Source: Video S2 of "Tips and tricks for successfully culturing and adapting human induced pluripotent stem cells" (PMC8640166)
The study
A methods paper giving protocols for growing, passaging, freezing and adapting human induced pluripotent stem cells (iPSCs), worked out on three iPSC lines the authors generated from human skin fibroblasts.

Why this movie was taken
It demonstrates the manual step used to harvest iPSC colonies from a culture well for cryopreservation. The colonies grow on a layer of irradiated human foreskin fibroblasts (HFF-1 feeder cells). The operator works in a laminar flow hood under a Nikon SMZ-745T stereomicroscope with a live camera, using a hand-held "stripper" micropipette with a 175 µm tip. There is no fluorescent marker. The film is a recording of the control monitor: the screen shows the culture, and its frame, on-screen menu and the surrounding bench are also visible, so shifts of the whole screen come from the recording camera. One view, no panels. The iPSC line, passage, time scale and scale bar are not given. The file was matched to Video S2 from its caption; a companion video shows a similar procedure for passaging.

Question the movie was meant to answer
How is the tool used on the colonies, and what happens to the colonies and the surrounding cell layer as it is used?

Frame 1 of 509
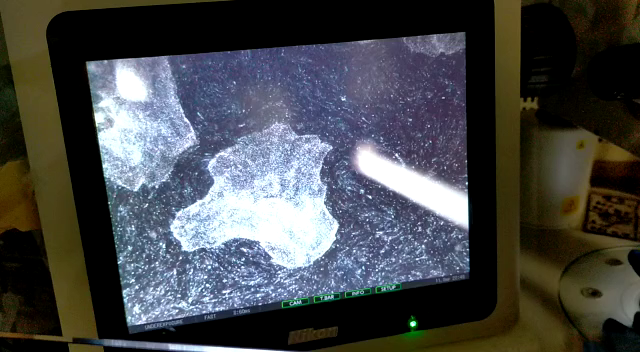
Human iPSCs grow here as compact colonies on a lawn of irradiated HFF-1 fibroblasts, which can no longer divide but still supply matrix and secreted factors that help keep the stem cells pluripotent. From other work, iPSCs hold to one another through E-cadherin junctions and to the matrix beneath through integrins, so a colony behaves as a cohesive epithelial sheet. Human iPSCs separated into single cells tend to die through ROCK-driven actomyosin contraction, which is why harvesting them as multicellular pieces helps survival. The procedure will test mechanically whether those cell-cell contacts hold while the attachment to the feeder layer gives way.

At this point the central colony is intact and attached: its granular, tightly packed cells scatter light strongly and end at a sharp, lobed border. The feeders around it remain a continuous layer of spindle-shaped cells, locally aligned and with no cleared track. The colony's brighter lower half may be thicker, with more piled-up cells, although uneven lighting could contribute. Very bright patches in the neighbouring colony could likewise be multilayered or differentiating areas, but without a marker identity stays open. The stripper tip is blurred, so it probably hovers above the culture beside the colony, and no cells appear disturbed yet.

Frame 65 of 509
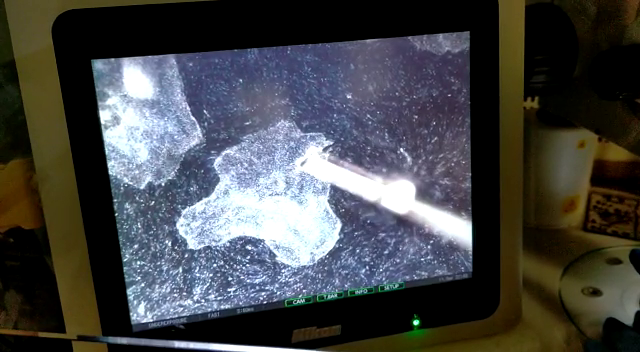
The colony's upper lobe is taking its first mechanical load, and its sheet is being slit open rather than lifted off. The tip came down into focus over the feeders, crossed to the lobe nearest it and began working back and forth, reaching inward from the colony margin. Behind it the smooth border is notched, and short, narrow dark gaps with bright, ragged lips run inward along the strokes, while the strip of cells between them stays where it was. Probably cell-cell junctions, and some cells, are tearing where the edge of the tip concentrates shear, and the bright lips are cells bunched or crumpled beside each cut. Adhesion to matrix and feeders still seems to hold the strip down.

The damage stays local: the rest of the colony keeps its outline, so the pull has not peeled the whole sheet. No cleared track is evident among the feeders; their radial streaking near the shaft is probably refraction by the medium's meniscus, not cell realignment.

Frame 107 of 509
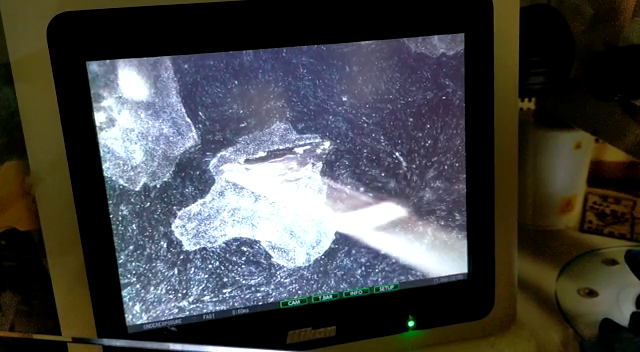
The colony's upper lobe is now being divided into strips, with cell-cell junctions failing along narrow lines while the cells on either side stay in place. Short tears at the margin came first. Repeated strokes then opened a gap deeper in the lobe and a longer one nearer its top, which now runs most of the way across as a dark slit with bright, ragged lips. Those lips are probably cells lifted, folded or piled up by the tip, with some likely crushed or torn.

The cap beyond the slit keeps its outline and has not floated off, so adhesion to the matrix and feeders still holds much of it. Scoring first probably sets fragment size, preserving most junctions within each piece. Whether feeders survive inside the slit is unclear, but the surrounding lawn remains continuous. The lower half looks uncut, though glare from the raised shaft hides part of it.

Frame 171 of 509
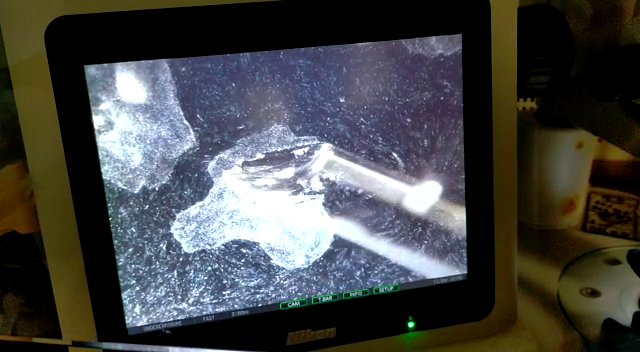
The iPSC sheet in the upper lobe is now being scraped away as well as cut, which leaves narrow strips beside a broad bare swath. The first slit widened into a dark band most of the way across the lobe, so that midway through these strokes roughly half of the lobe's middle had lost its bright sheet. New slits opened below it, extending the damage toward the colony's middle. Cell-cell junctions are probably tearing where shear is concentrated, and within the swath adhesion to matrix and feeders must also have failed. Strips that keep their place are still anchored.

The displaced cells have gone to the edges: bright, ragged clumps lie at the inner end of the strokes and at the lobe's margin on the tool side, where the tip now lies across the ends of the strips. Some cells there are probably crushed or detached.

The cap and the lower half largely keep their outlines, so tearing has not spread through the whole sheet. The surrounding feeder lawn still shows no obvious cleared track, but the dark floor of the swath could be feeders or bare substrate.

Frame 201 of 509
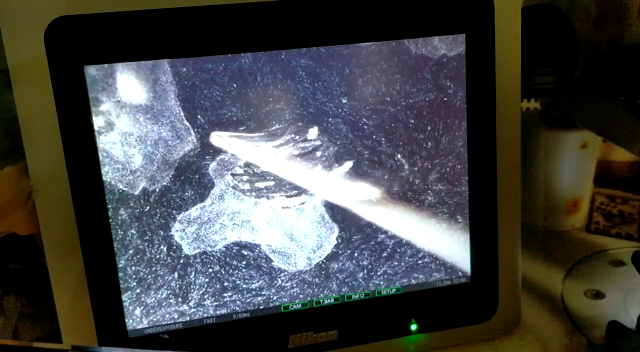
The cap at the top of the lobe, which had held through the earlier cuts, is now giving way. As the tip swept up from the middle of the lobe and out past its upper margin, the cap's even granular texture broke into thin, curved bright streaks with dark gaps between them. These are probably narrow ribbons of iPSCs left between strokes, their junctions torn along the gaps, although the shaft and its refraction obscure part of the area.

Two bright clumps stand out on the tool side, one staying in place as the tip moves past. That suggests bunched cells still tethered to the sheet or matrix rather than floating free, though some may be damaged.

With the glare shifted, a dark, broken line is visible between the shredded lobe and the lower half. The lower half keeps its granular texture and rounded border, so it has not been dragged along with the damaged tissue. The uncovered feeders still look continuous.

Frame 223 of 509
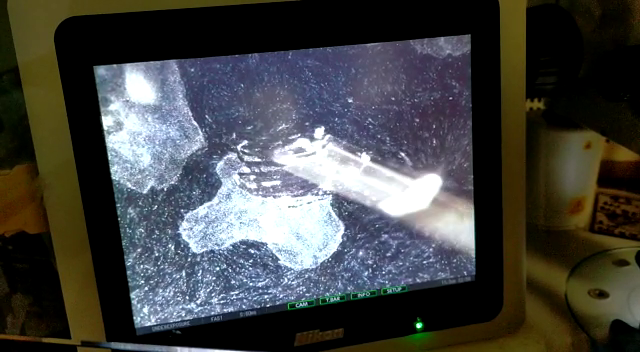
The iPSC cap is changing from thin ribbons into gathered clumps, so adhesion to the layer beneath is probably now failing alongside cell-cell junctions. Repeated short strokes across the upper margin leave little granular sheet there. Its remnants now form a hooked fold at the far end of the strokes and bright, bunched pieces on the tool side. Cells still joined within a ribbon would fold together like this once their attachment to matrix and feeders loosened, although direct pushing and crushing could look similar.

Release is incomplete. The topmost clump holds its place through several passes, while the one nearer the shaft seems to shift slightly outward, though refraction by the transparent tip makes that uncertain. Below, strips still meet an uncut rim on the far side, like teeth on a comb, so some junctions and anchorage survive there.

The lower half keeps its outline and texture, and the exposed feeders beyond the lobe look continuous. Whether feeders remain beneath the shredded cap cannot be told.

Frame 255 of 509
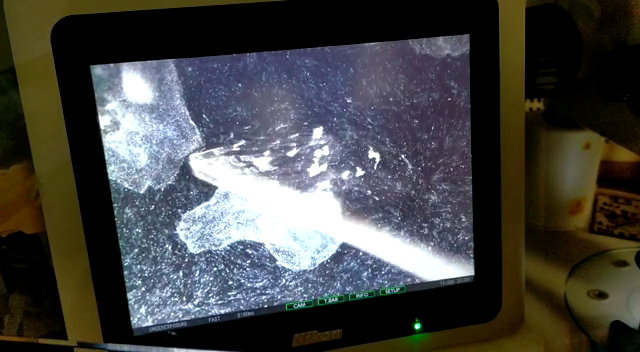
The upper lobe has largely stopped being a sheet and is now a scatter of small multicellular pieces. After short strokes among the tool-side clumps, the tip swept across the strips to the far rim and beyond, toward the neighbouring colony. Where ribbons and bunched folds had been linked, separate bright fragments now lie with dark gaps between them, so the last junctions bridging them have probably torn. Their compact shapes suggest that cells within each piece still adhere, though crushed cells or debris would also look bright.

The hooked tool-side piece has really moved: with the tip clear of it, it lies nearly its own width farther from the lobe than at the start of these strokes, so its hold on the layer beneath had given way at least briefly. Once the tip left, it stopped, and the topmost clump never shifted. Residual attachment, or simply settling in still medium, could hold these pieces, and none drifts away.

The shaft hides the comb-like rim, so its fate is unclear. The visible lower half and the neighbour's border remain intact, and the exposed feeder lawn shows no obvious tear.

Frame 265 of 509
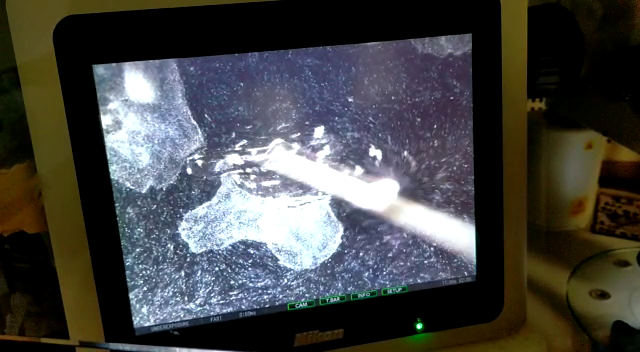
The far rim that had held the strips together like the back of a comb is starting to break, from its upper end downward. Two quick strokes between the middle of the lobe and the neighbouring colony crumpled the rounded knob of intact sheet there into bright lumps and opened a dark slit beneath it. Below that slit, the lower strips still join the lower half like the remaining teeth of the comb, so junctions and anchorage survive there. A few small pieces lie in the gap just short of the neighbour's border, probably torn from the rim and pushed outward by the tip. Their compact form fits small groups of cells still joined by junctions, although crushed tissue would look similar.

The lower half keeps its lobed outline, with the same fine dark slits along its upper margin and narrow strips between them. Cuts there have separated cells sideways without lifting the strips, so attachment underneath probably still holds. The tool-side clumps stay put as the tip passes back and forth, again suggesting residual adhesion or settling. The neighbour's border is intact, and the exposed feeders show no clear tear; their streaking beside the shaft comes and goes with it, as refraction would.

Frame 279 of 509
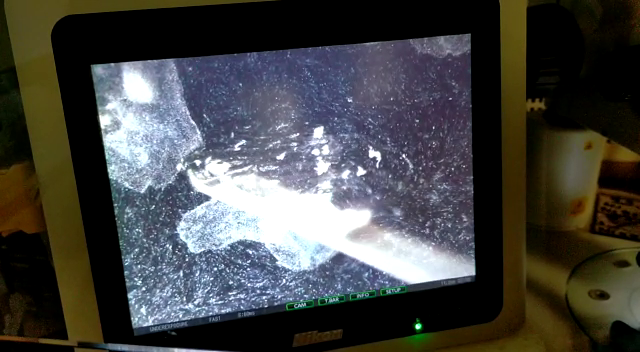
The sheet is being worked along the junction between the shredded upper lobe and the lower half, but few new breaks can be confirmed. The tip stroked twice to the gap beside the neighbouring colony, then swept sideways over the lower half's upper margin, and the broad, doubled shaft now hides the slits there. Cell-cell junctions are probably still tearing under it.

The pieces already cut are more informative. The tool-side clumps keep the same spacing and shapes through every stroke, so nearby fluid movement is too weak to carry them off. Some residual adhesion to matrix or feeders would explain this, though settled fragments could also stay put in gentle flow.

Close to the neighbour, bright fragments lie around the tip, some perhaps pushed there. The neighbour's border holds, and the visible outer lobes of the lower half have not shifted, so the load remains local. The exposed feeder lawn shows no clear tear.

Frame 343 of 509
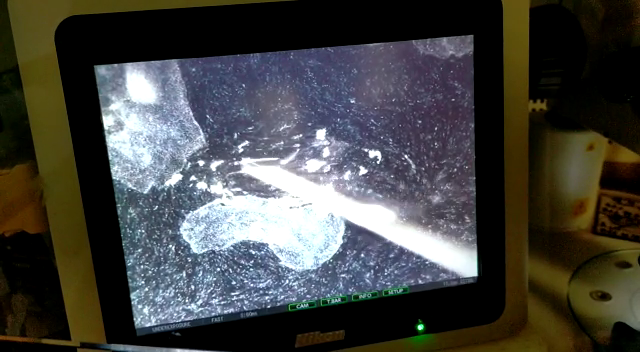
The lower half of the colony now stands as an almost separate island, because the rest of the far rim and the strips that linked it to the shredded lobe have broken into fragments. Repeated strokes along this boundary left short bright pieces and a mostly dark gap above a continuous, rounded sheet. A few fine slits remain in its upper margin on the tool side, so some junctions there have torn without the cut cells lifting away. The rest keeps its granular texture and outline, which fits intact cell-cell contacts and firm attachment underneath.

One fragment was carried across the gap: after the tip reached the neighbouring colony, a bright lump lay pressed against that colony's lower margin and stayed there. It must have lost its original hold, and it may have stuck to the neighbour's cells or merely lodged there. On the tool side, one clump looks broader than before, probably because the tip gathered a smaller piece into it. The outer tool-side clumps hardly move, so residual adhesion or settling still holds them; no pieces are clearly drawn into the tip.

The neighbour's outline is otherwise unchanged and the exposed feeder lawn shows no clear tear, but the gap's floor could be feeders or bare substrate.

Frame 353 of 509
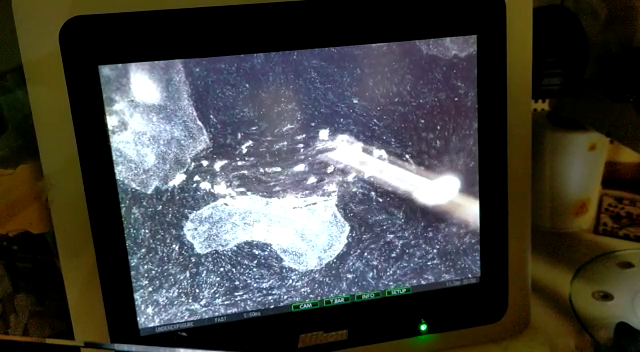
The loose iPSC pieces on the tool side are now being gathered together, so at least one has lost most of its hold on the layer beneath. The tip made two outward strokes from the middle of the shredded lobe, and the broad clump is no longer clearly in its earlier place. A small piece just under the topmost clump has become larger, probably because the tip pushed the broad clump against it. The topmost and hooked clumps kept their positions, so anchorage seems to vary from piece to piece. Bright pieces seen through the transparent shaft reappear outside it, so aspiration cannot be confirmed.

With the shaft withdrawn, the lobe's floor shows compact fragments among fine, roughly parallel strands. These could be surviving feeders or thin remnants of iPSC ribbon, so a completely stripped floor looks less likely. The lower half keeps its granular texture and outline, with the same slits along its upper margin, and the neighbour's border and surrounding feeder lawn remain intact.

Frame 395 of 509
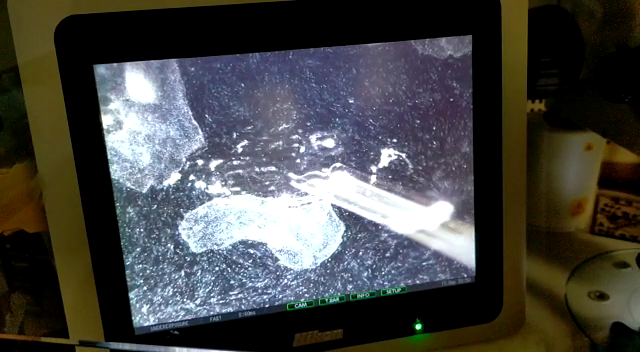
The tool-side clumps that had resisted earlier strokes are now being reshaped and merged, so the adhesion holding them to matrix or feeders is probably failing. After the tip swept outward past the topmost clump and returned, that compact piece became an open, looped cluster. The hooked piece became two to three times larger and branched, was pushed about its own width farther out over the feeders, and now reaches toward a thin curved streak there, with a smaller fragment close to the shaft. Both forms persist as the tip moves away, so refraction alone does not explain them.

Neighbouring iPSC fragments were probably swept together and stuck through exposed cell surfaces and matrix, or through sticky DNA from ruptured cells. The curved streak is not part of the cluster: it lay in the same place on the lawn before any cutting, so it is probably a feeder cell or fixed debris that the cluster has been pushed up to, and perhaps caught on.

The pieces still do not drift freely, and uptake into the tip remains unconfirmed. The tip now reaches the lower half's upper tool-side corner, but its visible outline and granular texture are unchanged, and the surrounding feeder lawn shows no broad tear.

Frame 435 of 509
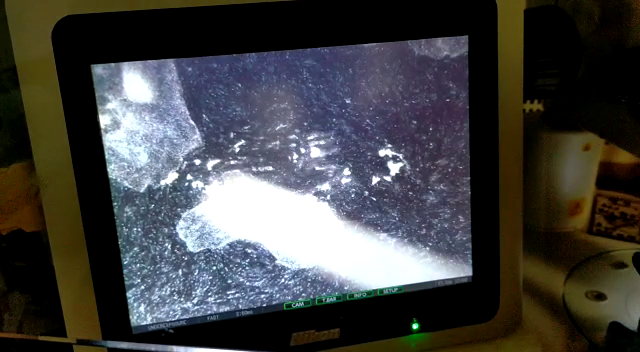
The last iPSC strips at the upper lobe's tool-side end have come apart into small, compact pieces, but these pieces stay on the feeder layer rather than floating away. Short strokes beside the lower half's upper corner left two or three bright fragments between it and the looped cluster, though the shaft may have hidden some of them earlier. Pieces seen through the transparent shaft lie in the same places once it moves off, so they were beneath it and not taken up.

The hooked cluster is rearranging without dispersing: its mass now sits in two lumps, pushed up beside the fixed curved streak on the lawn. Cell-cell junctions, matrix or sticky DNA from damaged cells could hold the lumps together or to that streak. The looped cluster now looks like compact pieces again, among fine parallel strands that could be feeders or ribbon remnants.

The blurred, glaring shaft now lies over the lower half, probably lifted for repositioning. The lower half's exposed far lobe keeps its granular texture and border, but cutting under the glare cannot be judged. The surrounding feeder lawn shows no broad tear.

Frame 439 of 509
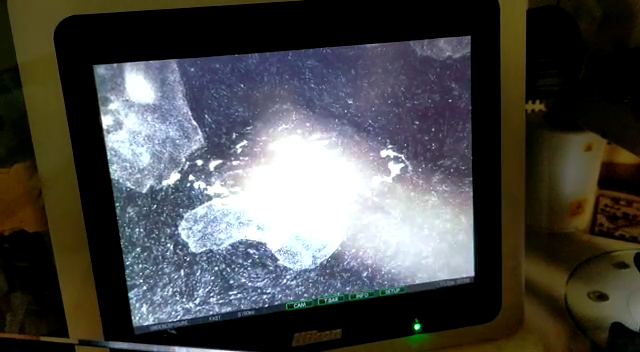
The iPSC colony shows no confirmed change while the tip is raised from the culture, and this brief pause tests how firmly the parts stay put. As the shaft defocuses and its glare moves up over the shredded lobe, both lower lobes of the remaining half come back into view with granular texture and a smooth, rounded border. The cells in these exposed parts therefore still form a cohesive, attached sheet, although its upper tool-side region is hidden and could carry new cuts.

The hooked cluster keeps its two lumps in place beside the fixed curved streak, and the fragments beside the neighbouring colony hold their spacing. Withdrawing the tip probably stirs the medium only weakly, too little to lift pieces held by residual adhesion, sticky matrix or simple settling. Pieces under the glare cannot be followed, so this interval gives no evidence on whether any were taken up. The visible feeder lawn remains continuous.

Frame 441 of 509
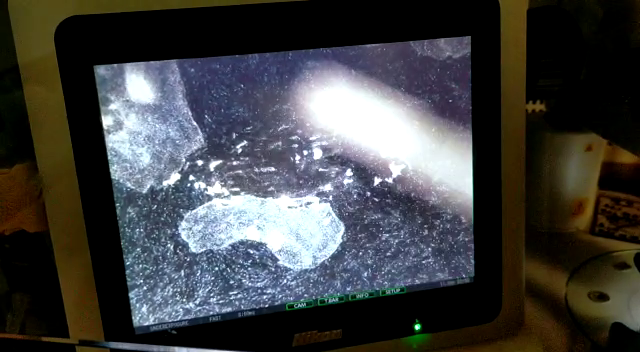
The uncut half of the colony has come through as one cohesive, attached sheet. With the tip raised clear, its granular texture and lobed border are continuous, including the part the glare had hidden. Only a few short slits mark its upper tool-side margin, matching those seen earlier, so that hidden interval brought no obvious new cutting. The cut edge has not visibly curled or pulled back, probably because adhesion to matrix and feeders resists tension in the sheet.

The former upper lobe is now a field of separate compact pieces, some nearly round, lying among fine strands that run roughly along the earlier strokes. These could be ribbon remnants or feeders combed by the tip; the floor looks sparser, with about half as many bright specks as the lawn beside it at the same level, so some feeder loss is possible. Pieces outside the glare stay put during withdrawal, so harvest looks incomplete. The hooked cluster's upper lump is hidden by the shaft, not demonstrably removed. The newly uncovered feeders beside the intact half remain continuous.

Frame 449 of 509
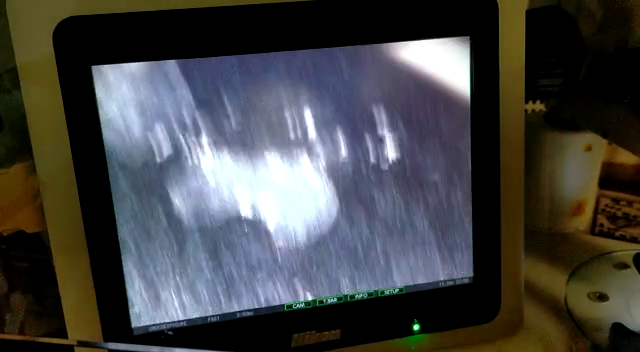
The iPSC culture shows no confirmed biological change here: the pieces stay where the tool left them, and then the whole field moves as a unit. As the raised tip withdraws, the hooked cluster comes fully back into view with both lumps beside the fixed curved streak. Its upper part was therefore only hidden, and neither the strokes nor the withdrawal carried it off.

The remaining half colony, the cut fragments and the neighbouring colony then smear and shift in the same direction, most likely because the dish is being moved or nudged. The fragments roughly keep their spacing from the intact half, with none clearly left behind. Residual adhesion would explain that, but medium close to the dish floor moves with it, so settled pieces could also travel along. The blur hides fine texture, so small detachments or feeder damage cannot be judged, and the cut pieces visible just before the movement had not yet been collected.

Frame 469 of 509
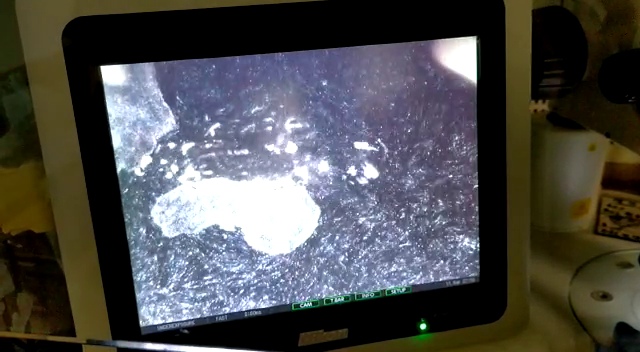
The dish is moved in several short steps, and the cut iPSC pieces now separate into two groups by how firmly they are held. The pieces beside the neighbouring colony and the thin strands in the shredded lobe keep their places relative to the intact half, so residual adhesion to matrix or feeders probably fixes them. The tool-side pieces do not: both lumps of the hooked cluster, the fragments at the intact half's upper corner and a round piece of the looped cluster swing along the line of movement while the feeders around them stay fixed. As the last step ends, the lower hooked lump swings by about its own length toward the level of the intact half, so this is not only blur.

These pieces have therefore come largely free of the floor and are moved by the sloshing medium. That they stay in the same neighbourhood fits a loose tether, perhaps sticky matrix, DNA or a few surviving contacts, though the slosh could also carry an untethered piece to and fro.

The intact half keeps its lobed border, still anchored among continuous feeders. Its glare grows with the changing illumination and hides its granularity and slits, so this is not evidence of thickening. The shredded lobe's floor again looks sparser than the lawn below the colony, which modestly supports local feeder loss, although lighting differs there too. No piece is collected in this interval.

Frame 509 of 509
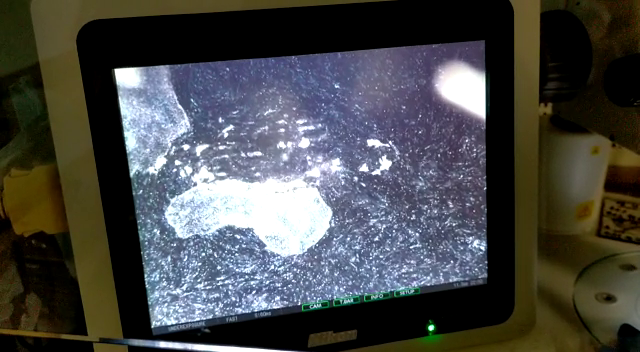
The loosened iPSC pieces on the tool side keep swaying after the dish has stopped, while the attached parts of the culture do not move. The two hooked lumps, the corner fragments and the round piece of the looped cluster swing away from the intact half and back together, each swing smaller than the last, and have nearly settled by the end. Sloshing medium damping out would do this, so these pieces have largely lost their hold on the layer beneath. They come to rest near, but not exactly at, the places they held before the dish was moved, slightly closer to the intact half, and none is washed away. A loose tether would explain that, although settled pieces in gentle slosh could behave alike.

The fragments and strands at the far side of the lobe stay fixed, so release is uneven: some of the colony is loose enough to lift, and some is still stuck down.

As the glare eases, the intact half regains its granular texture, confirming that its earlier whiteness was not thickening. Its border stays lobed and its cut edge has not visibly retracted, so junctions and anchorage still appear to balance tension in the sheet. The bright lump against the neighbour's lower margin is a displaced fragment; the sheet beside it looks unchanged.

The surrounding feeders remain a continuous lawn, while the shredded lobe's floor still looks sparser. The colony ends cut but not collected, and whether the pieces are viable or would survive freezing cannot be judged without a marker.

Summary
Human iPSCs form a cohesive sheet, held together by cell-cell junctions and anchored to matrix and HFF-1 feeders. The movie loads both kinds of attachment mechanically; without a time scale, times are frame numbers. The colony starts intact (frame 1). The tip slits the upper lobe's margin by frame 65, and by 107–171 strokes have cut the lobe into strips and scraped a broad swath bare, so junctions fail along narrow lines and anchorage fails locally. The cap is torn into ribbons (201), which bunch into clumps (223); one clump is then pushed outward by nearly its own width (226–255). The far rim starts to break by 265 and is in fragments by 343, leaving a nearly separate lower half. Tool-side clumps are later merged, reshaped and pushed farther (353–435). After the tip lifts (439–441), the lower half remains a lobed sheet with a few slits at its cut edge. When the dish is moved (449–469), far-side fragments stay fixed but tool-side pieces swing in the medium, and the swing dies away by 509. Junction and adhesion proteins are inferred from other work.

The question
The movie answers this partly. It clearly shows the stripper tip used as a blade and scraper: repeated strokes score and scrape one lobe into strips (107–201), then break and push these into small pieces (223–435). Release is uneven: the swaying pieces have largely come off the floor, whereas others are still stuck down (466–509). Damage is local. The lower half is largely spared, with slits along its upper margin, and the neighbouring colony shows no confirmed tear, although a displaced fragment lodged against its margin (291–509). The surrounding feeder lawn stays continuous, but the floor of the worked lobe looks sparser, so some feeders may be lost there. Collection is not shown: no uptake into the tip is confirmed, and many pieces remain at frame 509. Viability and recovery after freezing cannot be judged.

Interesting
1. The lower half's cut edge does not visibly retract (343–509). Anchorage may balance sheet tension, or tension may be low. I am fairly sure of the observation but not the cause. Laser cuts with and without blebbistatin, plus traction-force imaging, would test it.

2. Tool-side pieces swing by up to about their own length as the dish is moved and after it stops, then settle near their old places, while feeders and far-side fragments stay fixed (466–509). They have therefore largely lost floor adhesion, and a loose tether of junctions, matrix or DNA may keep them nearby. Confidence is high for the motion, moderate for detachment and low for the tether, because sloshing medium could return a free piece. E-cadherin, fibronectin and DNA stains, with DNase treatment and steady gentle flow, could separate these.

3. The worked floor keeps fine strands parallel to the strokes but has about half as many bright specks as the lawn at the same level (441–445). Feeders may be combed or partly removed, or the strands may be iPSC remnants. Confidence is low because lighting varies. Staining for OCT4, a fibroblast marker and cell death, before and after cutting, would decide.

